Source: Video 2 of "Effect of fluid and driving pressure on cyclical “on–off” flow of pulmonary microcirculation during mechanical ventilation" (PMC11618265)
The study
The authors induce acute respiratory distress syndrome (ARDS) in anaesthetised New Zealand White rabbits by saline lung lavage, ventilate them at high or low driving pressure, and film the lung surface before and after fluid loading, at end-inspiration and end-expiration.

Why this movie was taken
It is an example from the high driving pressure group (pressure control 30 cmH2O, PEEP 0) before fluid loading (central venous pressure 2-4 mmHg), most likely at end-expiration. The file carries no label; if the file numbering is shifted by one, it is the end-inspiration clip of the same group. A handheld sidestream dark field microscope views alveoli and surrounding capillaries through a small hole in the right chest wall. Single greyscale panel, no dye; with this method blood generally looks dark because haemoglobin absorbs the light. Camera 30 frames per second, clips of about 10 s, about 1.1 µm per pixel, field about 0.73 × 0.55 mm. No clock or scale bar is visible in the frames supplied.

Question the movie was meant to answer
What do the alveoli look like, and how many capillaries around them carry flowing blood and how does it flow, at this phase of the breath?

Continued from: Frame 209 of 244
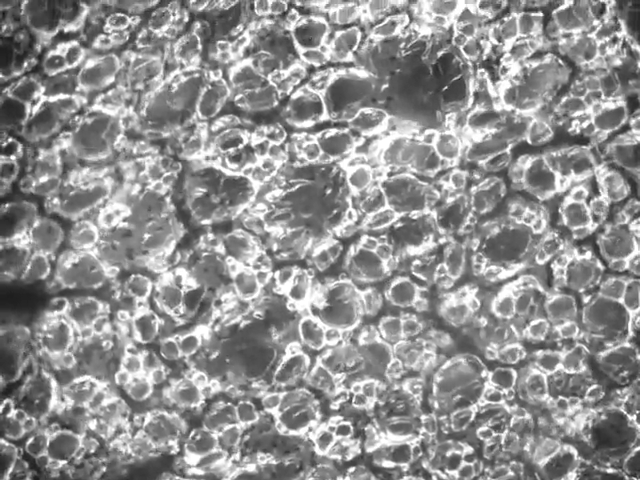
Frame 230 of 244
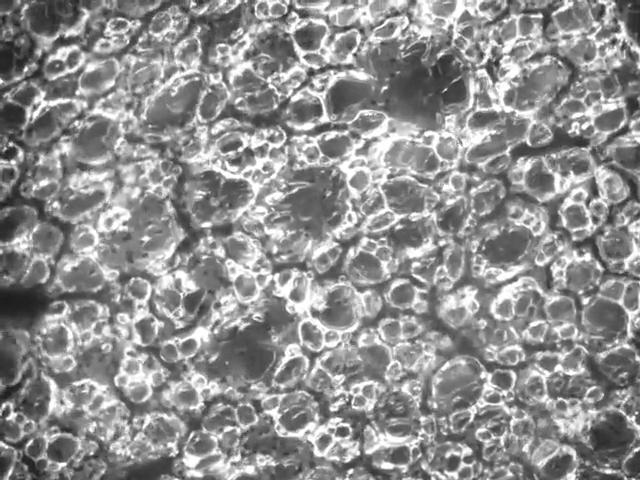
Red cells still creep along the capillary around the small round alveolus beside the pale upper-left airspace, at roughly 30 µm/s over these 0.7 s, while the surface scarcely moves. This nearly motionless stretch again separates blood movement from tissue movement. Elsewhere on the lung surface little changes along the walls, so perfusion remains sparse. On the pale airspace, some lower specks darken and change shape but keep their places; stalled cells, debris or compression remain possible.

The bright crescent inside the round alveolus also stays where it was, with only slight changes in sharpness that focus could explain.

The dark zone on the wide central airspace remains broad and sharply bounded, covering much of its face. Because it outlasts the jolt, it is more than a passing blur, though a lasting change of tilt would look the same as moved liquid.

About 7.7 s have passed without a visible breath. The left part of the surface settles by about 3-4 µm and the right by about 2 µm, with no recruitment or collapse. The larger vessels stay dark, probably blood-filled.

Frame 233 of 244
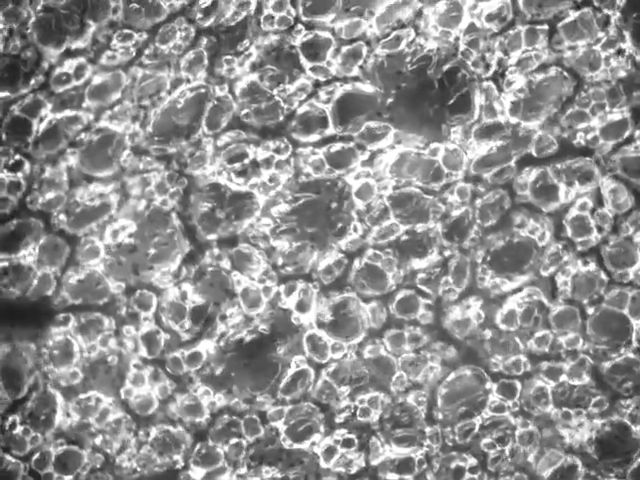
The lung surface is jolted again, now nearly 7.8 s without a visible breath. Alveoli, small clustered spaces and dark vessels slide together by roughly 18 µm within about 0.07 s, then slip back about 4 µm. That quick shift and slight recoil fit elastic tissue tugged by a heartbeat or probe movement; inflation should spread neighbouring rims apart, and they do not spread. The left travels 1-2 µm farther than the right, consistent with tilt or uneven contact.

On the pale upper-left airspace, the dark specks blur during the slide, then reappear in much the same arrangement around the bright fleck. They therefore ride with the tissue, as stalled cells, debris or fixed features would; very slow red cells cannot be excluded. The vessel at the left edge and its narrow continuation stay dark and probably blood-filled, but so short a jolt cannot separate flow from stasis.

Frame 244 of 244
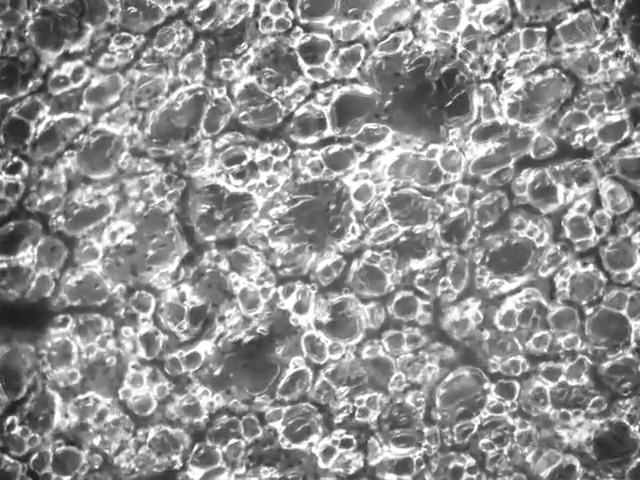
The lung surface settles after the last jolt, moving only about 2-3 µm over this 0.4 s, and the clip ends about 8.1 s in without a visible breath. Rims sharpen again, and alveoli, small clustered spaces and vessels keep their neighbours. The airspaces stay unevenly aerated, with no recruitment or collapse seen. They are not wholly unchanged since the start: the surface has shortened by about 13% along the direction of drift and not at all across it, which fits tissue bunching against the probe better than the lung emptying. Some slow loss of volume cannot be excluded.

The lung is held at one phase of the breath, though the pictures alone cannot say which.

On the pale upper-left airspace, specks come back into focus around the bright fleck in broadly the same arrangement, so they remain stalled cells, debris or fixed features. The vessel beside it stays dark and shows faint crosswise streaks, which motion can produce and which are no sign of flow. This last stretch is too brief and unsettled to say whether the slow flow in the capillaries nearby continues. Larger vessels are probably blood-filled.

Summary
The subpleural lung exchanges gas between alveoli and the capillary mesh in their walls. Surfactant normally keeps small airspaces open, and vascular and alveolar pressures decide which capillaries carry blood. Here, after lavage, aeration is patchy: airspaces up to about 120 µm wide sit among rounded spaces of about 10-50 µm, which may be narrowed alveoli or bubbles in residual fluid. For about 8.1 s no airspace I could follow opened or collapsed, and no breath appeared, so ventilation was probably held.

Blood flow is sparse and slow but visible. The broad vessel beside the largest airspace streams toward its wide dark end at roughly 0.07-0.15 mm/s for the first 2.3 s; later its grain still churns, with no readable direction. A few capillary paths about 6 µm wide carry grains at roughly 20-90 µm/s, in opposite directions in different places. Other dark vessels stay evenly dark and probably blood-filled.

The surface moved about 250 µm, mostly one way, in steps. Many came about 0.25 s apart, as heartbeats would, so beats probably nudged lung already sliding under the probe. The tissue shortened about 13% along the drift and not across it, which favours bunching over deflation.

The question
Partly. Frames 1, 132, 178 and 244 show uneven aeration, with wide airspaces bordered by crowded small ones. The clip alone does not give the phase. Four videos are described and the files are numbered 2 to 5, so this one, the first, is probably the end-inspiration clip. The next file shows smaller airspaces and more capillary paths with movement, which agrees, although image quality differs.

Capillaries with moving blood include a branching set beyond the three-chambered alveolus (frames 30-106) and a curved line around a small round alveolus beside the pale upper-left airspace (frames 45-231), where flow appears slower later. Red cell-sized specks also cross the wide central airspace (frames 29-42). I cannot give a full count: compression hides faint or fast flow, and evenly dark vessels could be flowing or still. Crosswise streaks (frame 70) come from motion and are no evidence of flow.

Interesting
1. Tiny spaces persist beside large ones. If they are bubbles, surface tension should shrink the smallest within seconds, so persistence could mean residual surfactant; if alveoli, support from neighbouring walls. I am fairly sure of the persistence, unsure of the cause. Test: optical coherence tomography to find tissue walls, and surfactant assays of the fluid.

2. Specks stay fixed on the pale upper-left airspace for most of the clip while grains stream around the small alveolus next to it. They could be trapped red cells or leukocytes, hence local stasis beside flow, or surface debris. Confident that they travel with tissue; identity unknown. Test: labelled red cells and leukocytes, a plasma dye, and rinsing the pleura.

3. The wide central airspace's face darkens by about 40% over the clip, and a sharply bounded dark zone spreads across it from about 5.7 s, while the other airspaces measured keep their brightness. Liquid may be shifting or the air-liquid surface changing curvature, but local tilt is possible. Moderate confidence in the change, low in the cause. Test: a stabilised probe, with fluorescent dye in the lining liquid.

